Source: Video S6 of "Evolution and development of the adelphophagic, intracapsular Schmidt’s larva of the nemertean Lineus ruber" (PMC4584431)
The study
The authors follow development in the marine ribbon worm Lineus ruber, whose embryos develop in egg capsules inside a jelly mass. They use light and confocal microscopy, labelling of dividing cells and gene expression to describe the larva and its change into a juvenile worm. Gravid adults were collected near Bergen, Norway; egg masses were kept in filtered seawater at 14 °C.

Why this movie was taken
It is part of the basic description of juveniles around the time they leave the egg mass. Live, untreated juveniles (the elongated worms) are filmed together with eggs of another animal, the annelid Platynereis dumerilii (the small round bodies). There is no fluorescent marker; colours are those of the specimens under illumination on a dark background. It is a single panel, and the first and last frames differ in magnification and brightness, so the view changes during the file. The exact age of the worms, frame interval, real duration and scale are not given; many frames in the file are repeats.

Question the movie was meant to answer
How do the juvenile worms behave when annelid eggs are around them?

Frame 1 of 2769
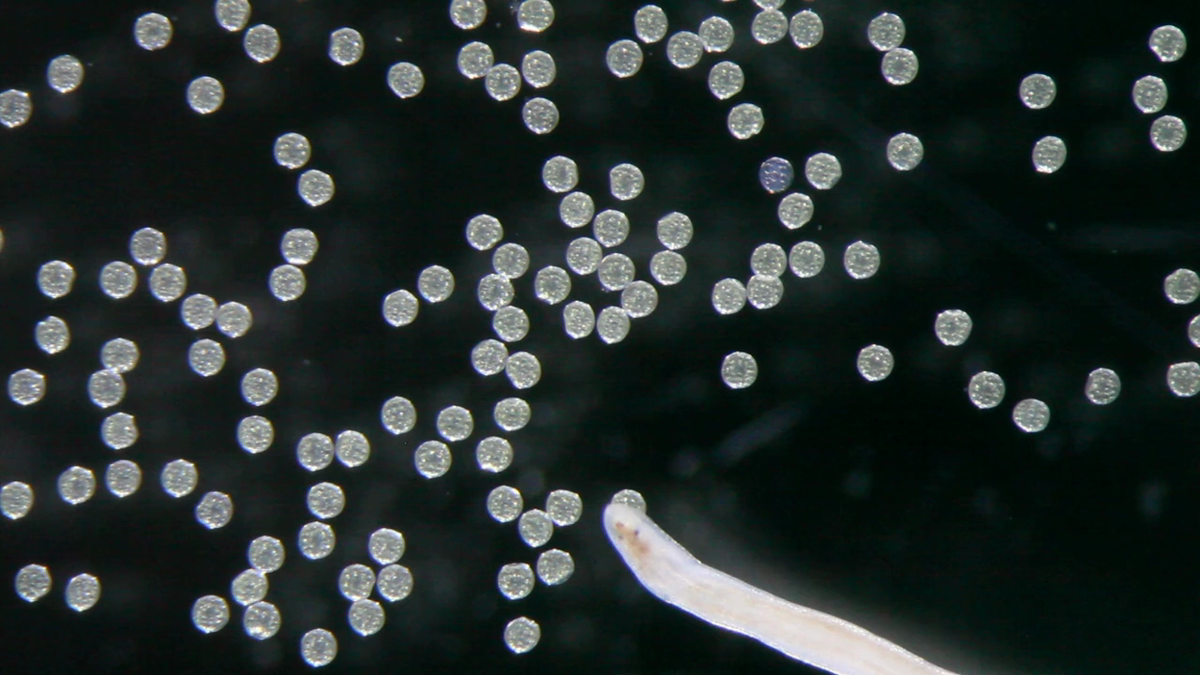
The system is a predator-to-be and potential prey: a young *Lineus ruber* among eggs of the annelid *Platynereis dumerilii*. In this ribbon worm, the developing animals feed on sibling embryos inside the egg capsule, so the movie asks whether a juvenile still treats eggs, now another species', as food. Nemerteans generally glide on epidermal cilia and mucus, while body-wall muscles stretch, bend and shorten the body. Sensory structures of the head, including chemosensory organs, guide them. In *Lineus*, the mouth opens on the underside behind the head tip, separate from the pore of the eversible, stylet-less proboscis, so touching an egg with the snout is not the same as swallowing it.

Here the juvenile extends its head into the egg field, with its trunk elongated and gently bent. The reddish-brown patch in the head probably combines eye pigment with the coloured brain region. One egg lies against or partly behind the head tip; a single view cannot separate contact from overlap. The eggs look round and intact, their granular interiors consistent with yolk and lipid stores, and each is narrower than the worm's body. No proboscis or open mouth is visible, so the juvenile appears to be exploring, with feeding not yet shown.

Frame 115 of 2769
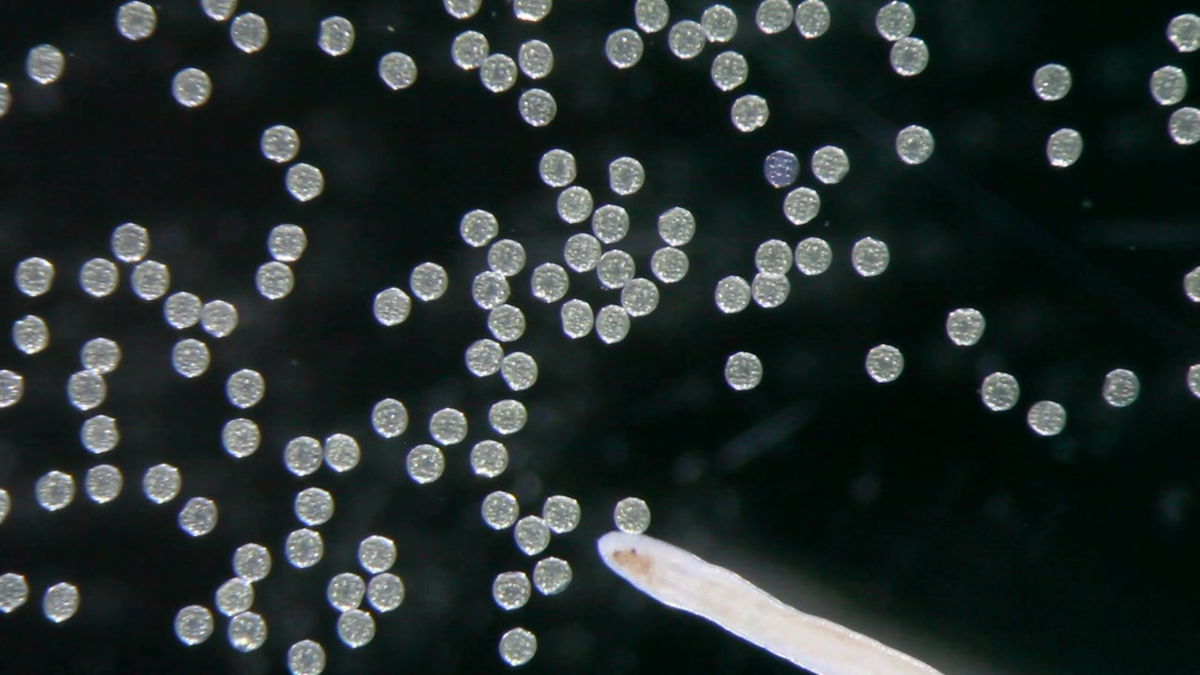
The juvenile samples an egg with its head and stays against it. The head first slides further over the egg, hiding it completely, then draws back and becomes blunter, uncovering it again. It next stretches forward on a slightly different bearing, along the egg's near side, as a slimmer, straighter tip that still touches the egg at the end. The blunting fits contraction of longitudinal body-wall muscle, and the slimming fits its relaxation with circular muscle squeezing the fluid-rich tissues forward. Cilia may contribute to the advance.

The egg reappears whole and keeps its place among its neighbours, so the earlier overlap was mostly the head lying over it, without evident pushing or capture. Only the front of the head covered it, whereas the mouth lies further back, and no proboscis is seen. The head's sensory cells probably tested it by touch or chemistry, although chance passage is possible. The egg field begins to spread apart at the end because magnification changes, not because eggs moved.

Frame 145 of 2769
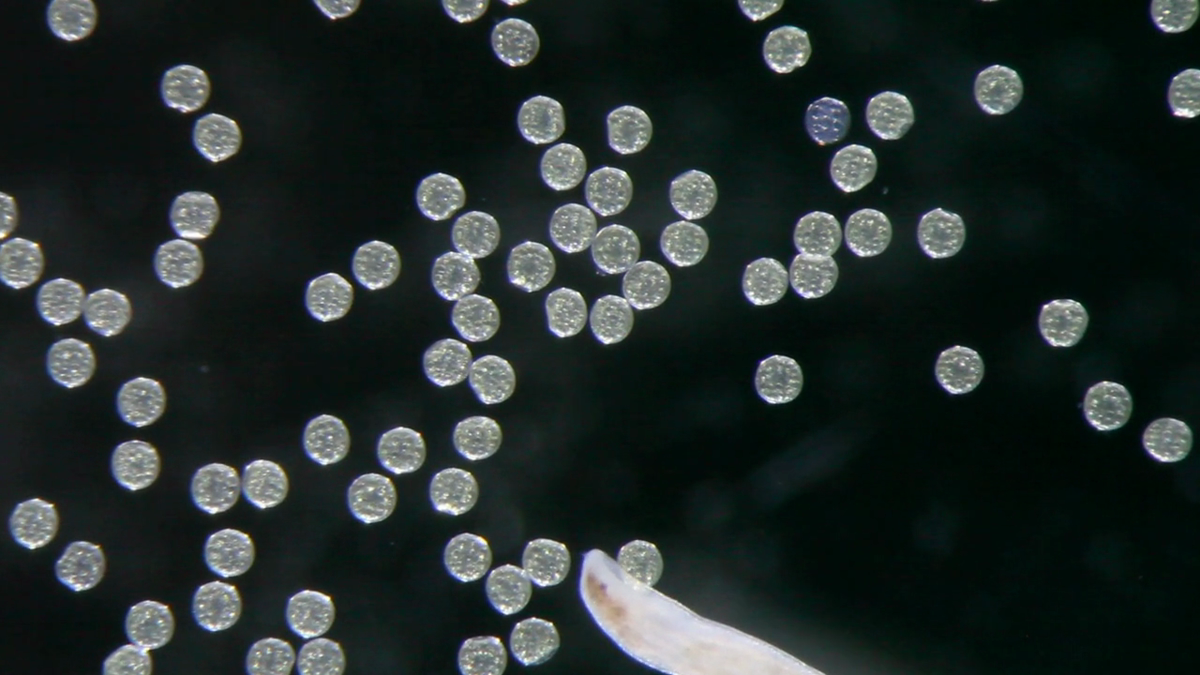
The juvenile turns its head around the egg it has been lying against. The front of the body first keeps its course beside the egg, then hooks around it, most clearly late in the interval, so the snout narrows and edges into the gap before the next egg while the side of the head overlaps the egg's near edge. Such a bend fits stronger contraction of longitudinal muscle on the egg-facing side, with the opposite side stretching. The pigmented patch shifts toward the outer margin of the head, which suggests that the head also rolls, possibly bringing a lateral sensory slit or the underside nearer the egg.

The egg stays round and keeps its spacing from its neighbours once the continuing zoom is allowed for, so it is neither gripped nor pushed. Turning around an egg already in contact makes chance passage less likely. Chemical or touch cues probably steer the turn, but no feeding is visible.

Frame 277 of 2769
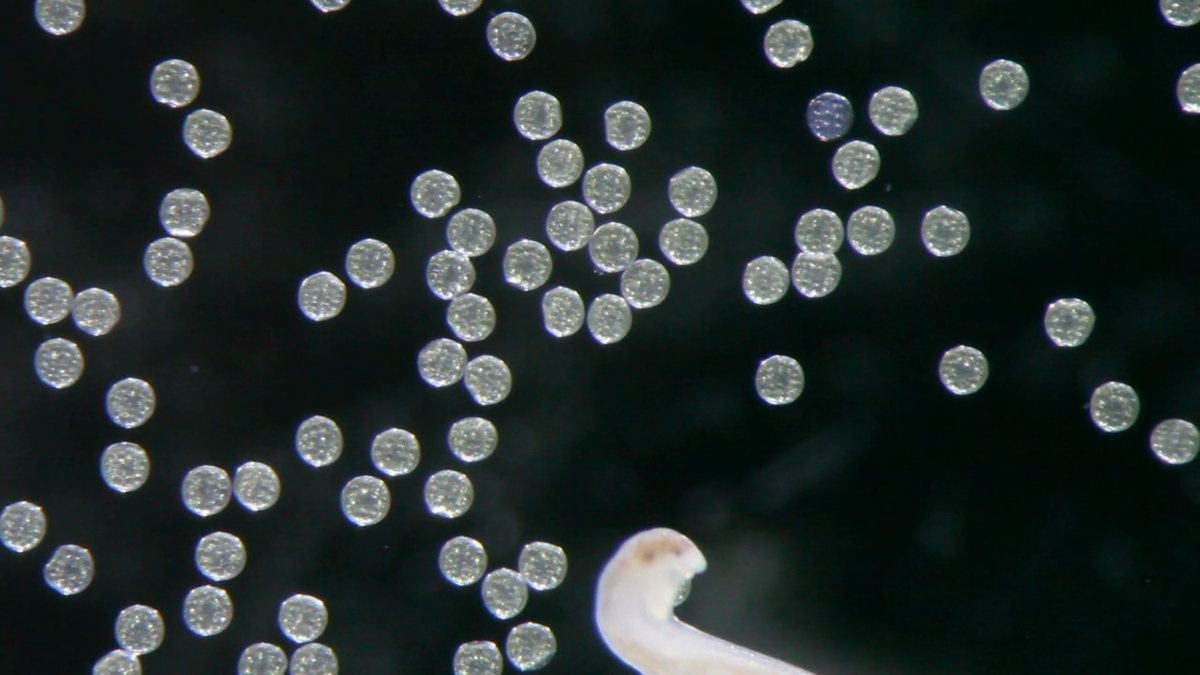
The juvenile now handles the egg: it curls its head around it and brings the stretch behind the snout, where the mouth should lie, against it. The head first leans slowly over the egg's near side, then closes quickly late in the interval into a hook, with the snout pointing back past the egg toward the trunk. Strong longitudinal muscle contraction on the inner side probably drives this. The pigmented patch lies along the outer curve, so the head has probably rolled and the bend may be largely ventral, bringing the mouth side to the egg.

The egg also moves for the first time, gradually shifting by about half its diameter or more from its neighbours, which keep their spacing. Head pressure, cilia or mucus could move it. Only a sliver remains visible in the hook's hollow, so it may be covered by the head or partly entering the mouth. This looks like the start of feeding, but neither swallowing nor proboscis use is visible.

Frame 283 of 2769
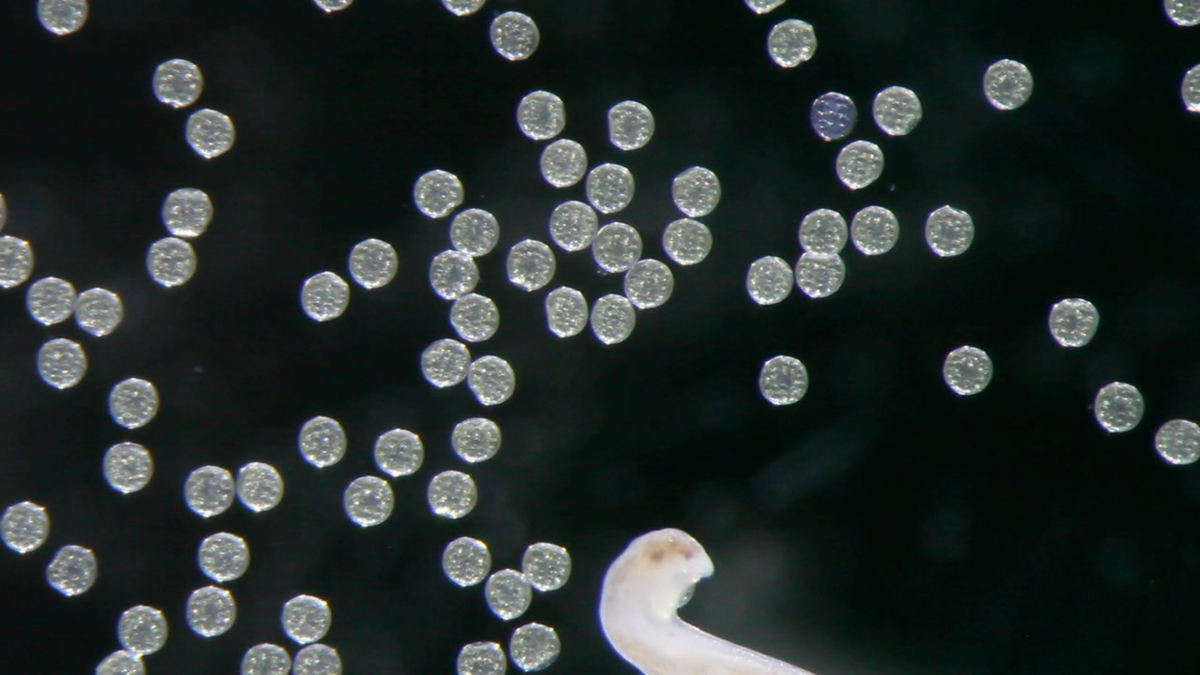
The juvenile keeps its hold posture around the egg and tightens it slightly. The snout edges further over and down toward the egg, by less than a quarter of an egg's width, narrowing the notch between them, while the outer curve of the head and the bent neck barely change. This fits sustained longitudinal muscle contraction on the inner side of the bend, probably keeping the mouth region against the egg.

The visible part of the egg stays much the same size, rounded and granular, and moves only with the small shift shared by the whole field. The egg is therefore not measurably drawn inward over these few frames. It may be resting under the head or held at the mouth, and ingestion remains unproven.

Within the pigmented patch, two darker spots stand out and are probably eyes, refining the earlier reading of one mixed patch of eye and brain colour.

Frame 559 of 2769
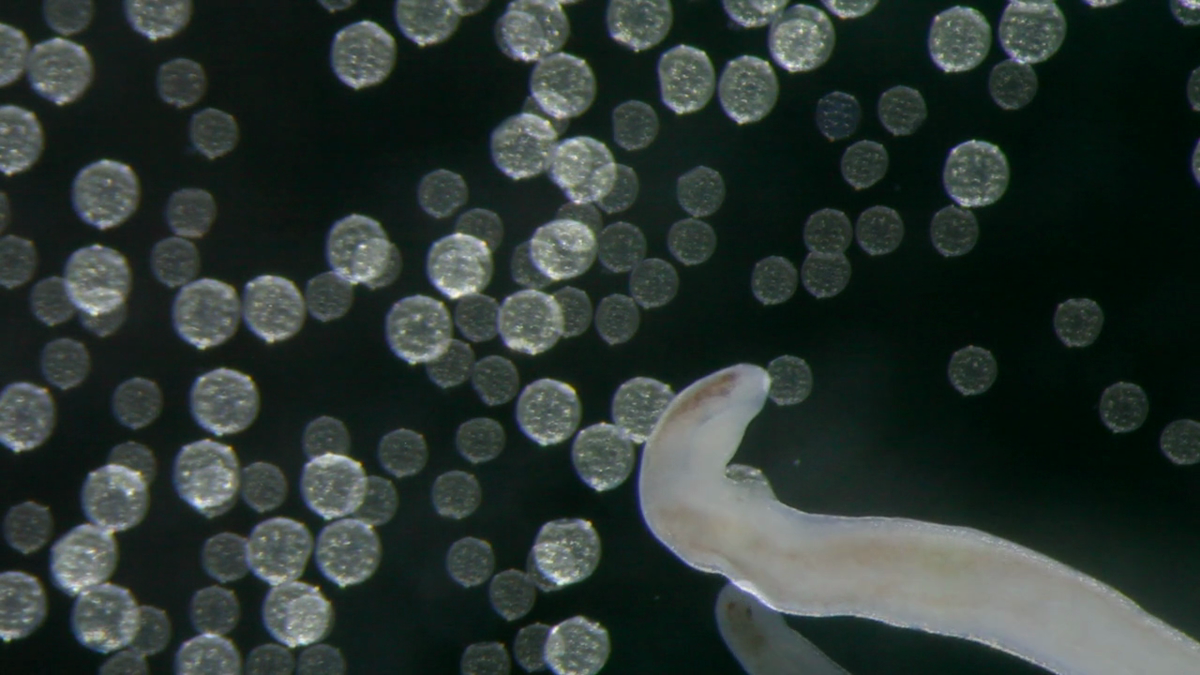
The juvenile takes the egg in through its mouth, confirming that the wrap leads to feeding. The head first unhooks: the snout lifts away, fitting relaxation of the inner longitudinal muscles, and exposes most of the egg. Yet the egg stays against the inner bend behind the head, where the mouth lies. The rear lip then climbs over it while the body creases on the opposite side, and the exposed cap sinks quickly into a bulge that flattens as the head straightens. Mouth-rim muscles and foregut cilia or suction probably do the work.

The footage dissolves into a closer view, so the small eggs and lower head are remnants of the earlier shot, not a second worm. The new view shows the same arrangement of eggs at about 1.3 times the magnification, so it is very probably the same animal after an unknown gap. Again only an egg's cap protrudes from a notch in the body wall behind the head, consistent with a widely stretched mouth. A yolk-tinted patch already lies further back in the trunk, perhaps the earlier meal. No proboscis appears.

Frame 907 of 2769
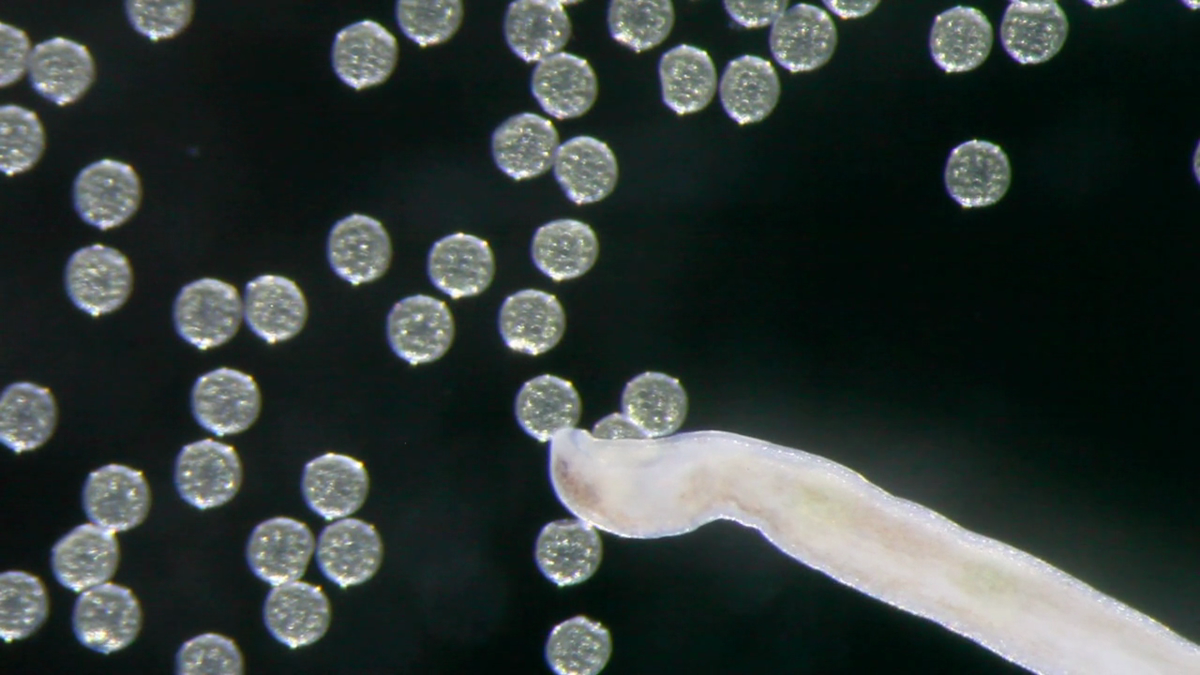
The juvenile swallows an egg and then starts on another, giving the strongest feeding evidence so far. The egg protruding behind the head first becomes a rounded bulge enclosed by thin, stretched tissue, its granular contents showing through. As the head straightens, the bulge disappears, and its yolk tint can be followed as a patch moving back inside the body toward an older patch already in the trunk. The distance between the two shrinks from about four egg diameters to about two, so the meal is carried along the gut and not merely shifted with the whole body. Closure of the mouth rim, with foregut muscle and cilia, probably drives it.

The head then rolls to show its eyespots, swings down to a touching pair of eggs and slides over them. By the end it has hooked again, snout curled past one egg, leaving only a cap exposed at the inner bend, while its partner is barely displaced. Repeating the wrap after a meal suggests an organised feeding routine, probably cued by touch or chemistry. Again no proboscis appears, and this second egg is not yet swallowed.

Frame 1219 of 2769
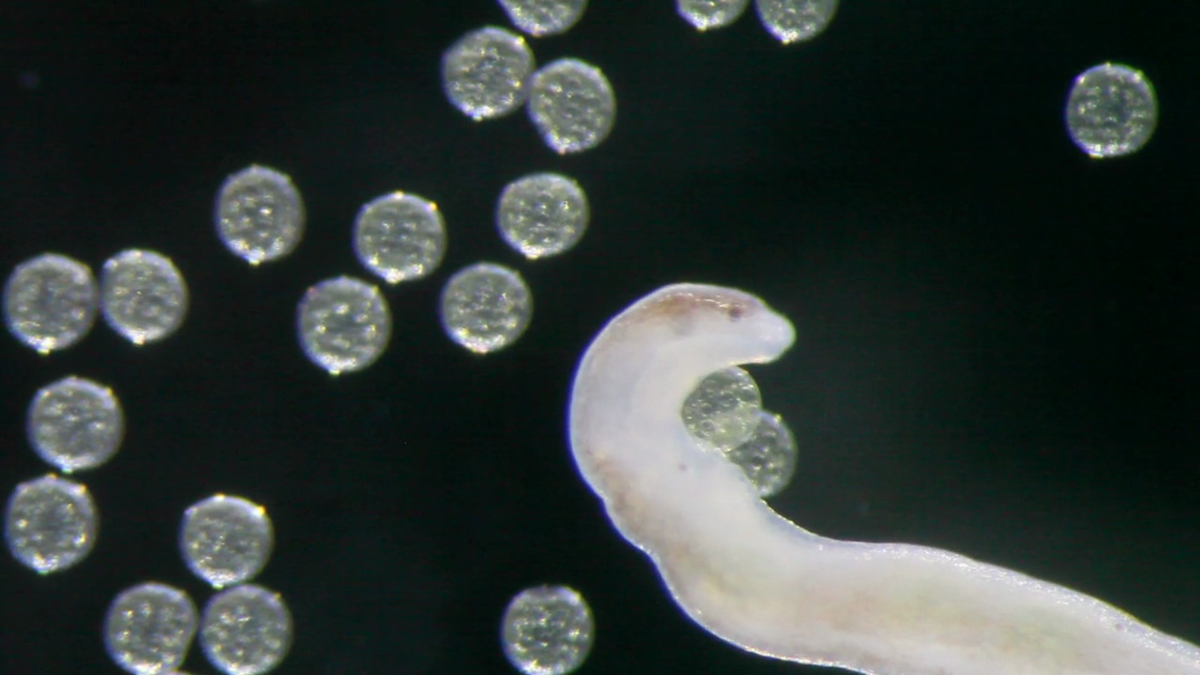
The juvenile swallows the wrapped egg and, without uncurling, gathers the two beside it. As the snout stretches past the neighbouring egg and bends over it, the capped egg becomes a translucent, granular bulge beneath the inner surface of the bend, where the mouth lies. The bulge then flattens, leaving a brief notch that may be the closing mouth, while its yolk tint slides back into the trunk and joins two older patches, making three. Foregut muscle and cilia probably move it.

The flanking eggs, at first on either side of the capped one, end up touching each other in the hook, as expected if the egg between them was removed and the head swept them together. The hook then deepens, bringing the nearer egg into the inner bend, where it remains outside. Pigment and a probable eye along the outer curve support a largely ventral bend, probably held by ventral longitudinal muscle. Mucus may help hold the eggs, and no proboscis appears.

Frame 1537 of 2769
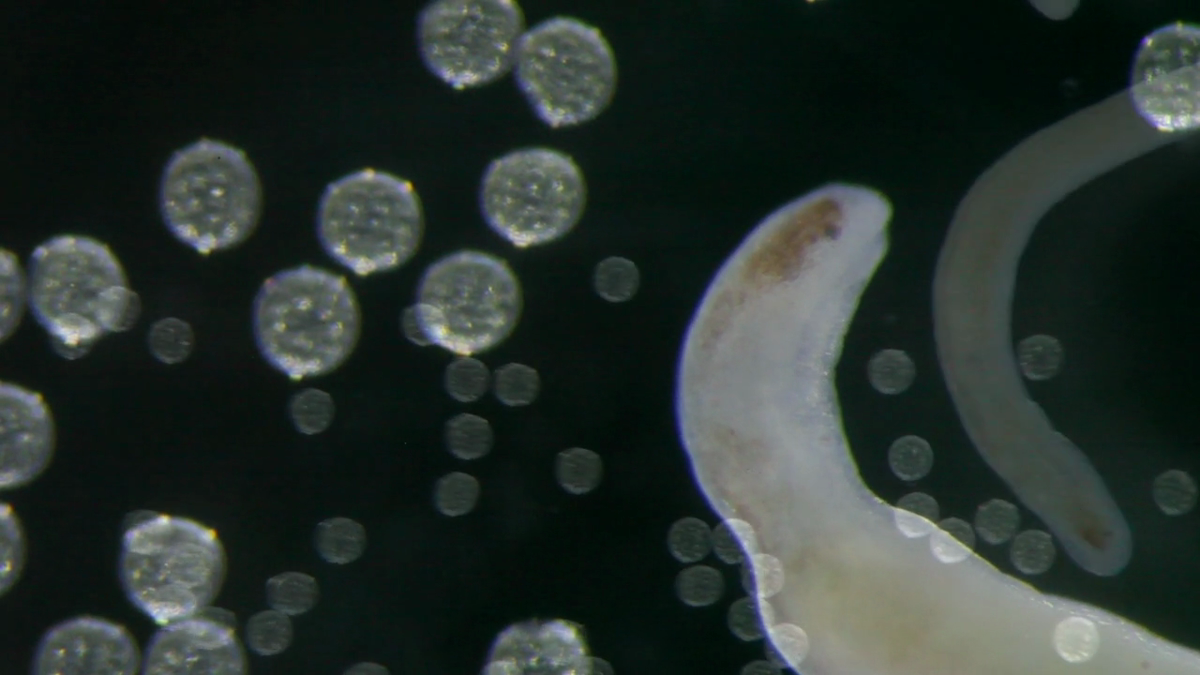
The juvenile swallows both gathered eggs one after the other, without uncurling between them. The egg further back along the bend goes first: the rear lip climbs over it until only a sliver shows, and the body wall just behind bulges around it. Meanwhile the nearer egg rides up in front of the head, looking smooth and tinted because it is out of focus against pale tissue, then settles back whole and granular into the open notch. The rear lip next climbs over this egg until it is a translucent bulge behind a narrowing slit. This supports placing the mouth on the inner, ventral side of the bend.

Each bulge flattens while its yolk tint moves back to join the patches already in the trunk, which crowd into a nearly continuous row, consistent with backward transport by foregut muscle and cilia. A crease on the opposite side of the body suggests strong local muscle contraction during engulfment. The head finally straightens with no egg left beside it, so the hold probably relaxes once the mouth is empty. No proboscis appears, strengthening the case for direct oral engulfment.

The faint second worm and small eggs belong to the next shot dissolving in.

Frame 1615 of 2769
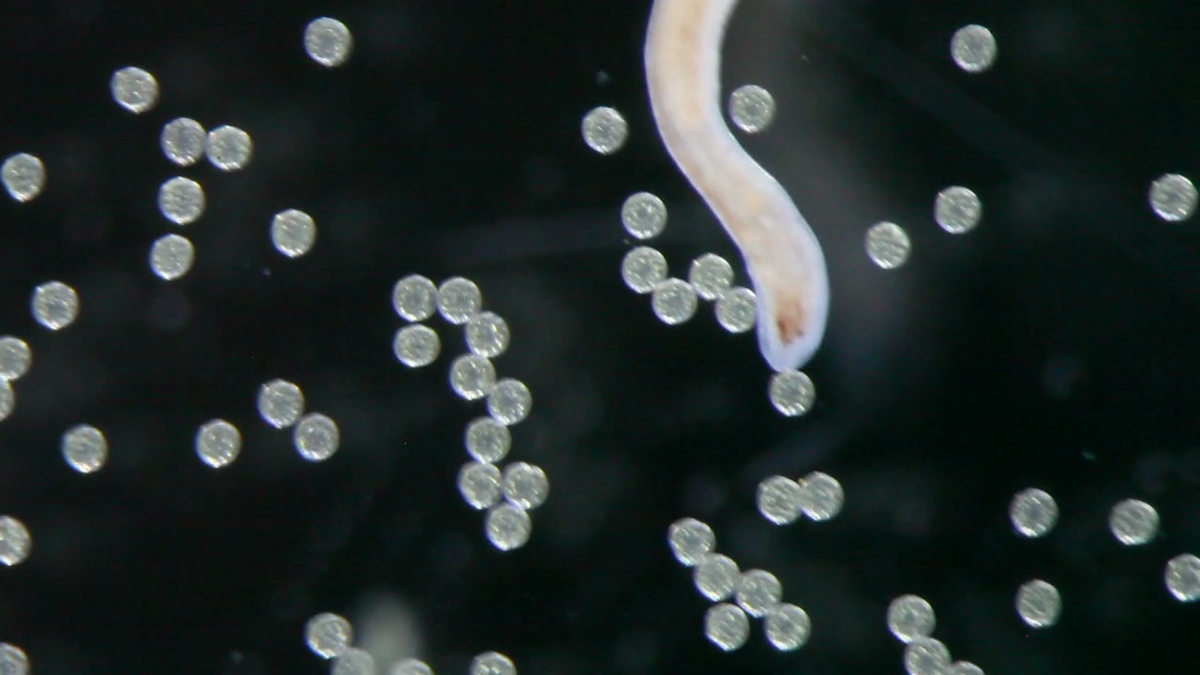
The fed juvenile ends its bout by rolling and shortening its head, and the next shot starts again at the search stage. As the first worm fades, its snout straightens and turns blunt, and the pigmented patch swings toward the middle of the head. This fits longitudinal muscle contraction plus a twist that undoes the feeding posture.

The faint second worm now fills the new, wider view, and nothing shows whether it is the same animal. Its head first stays almost still, then advances late in the interval until the snout meets the egg ahead, while its flank leans on the end egg of a small cluster. Cilia and body stretching probably drive this slow approach. Nearly all eggs keep their spacing while the whole field shifts; only the flank egg seems nudged slightly toward its neighbour.

Snout contact with the egg ahead resembles the sampling seen before the earlier wraps, probably by touch or chemistry. No hook, mouth opening or proboscis is visible yet.

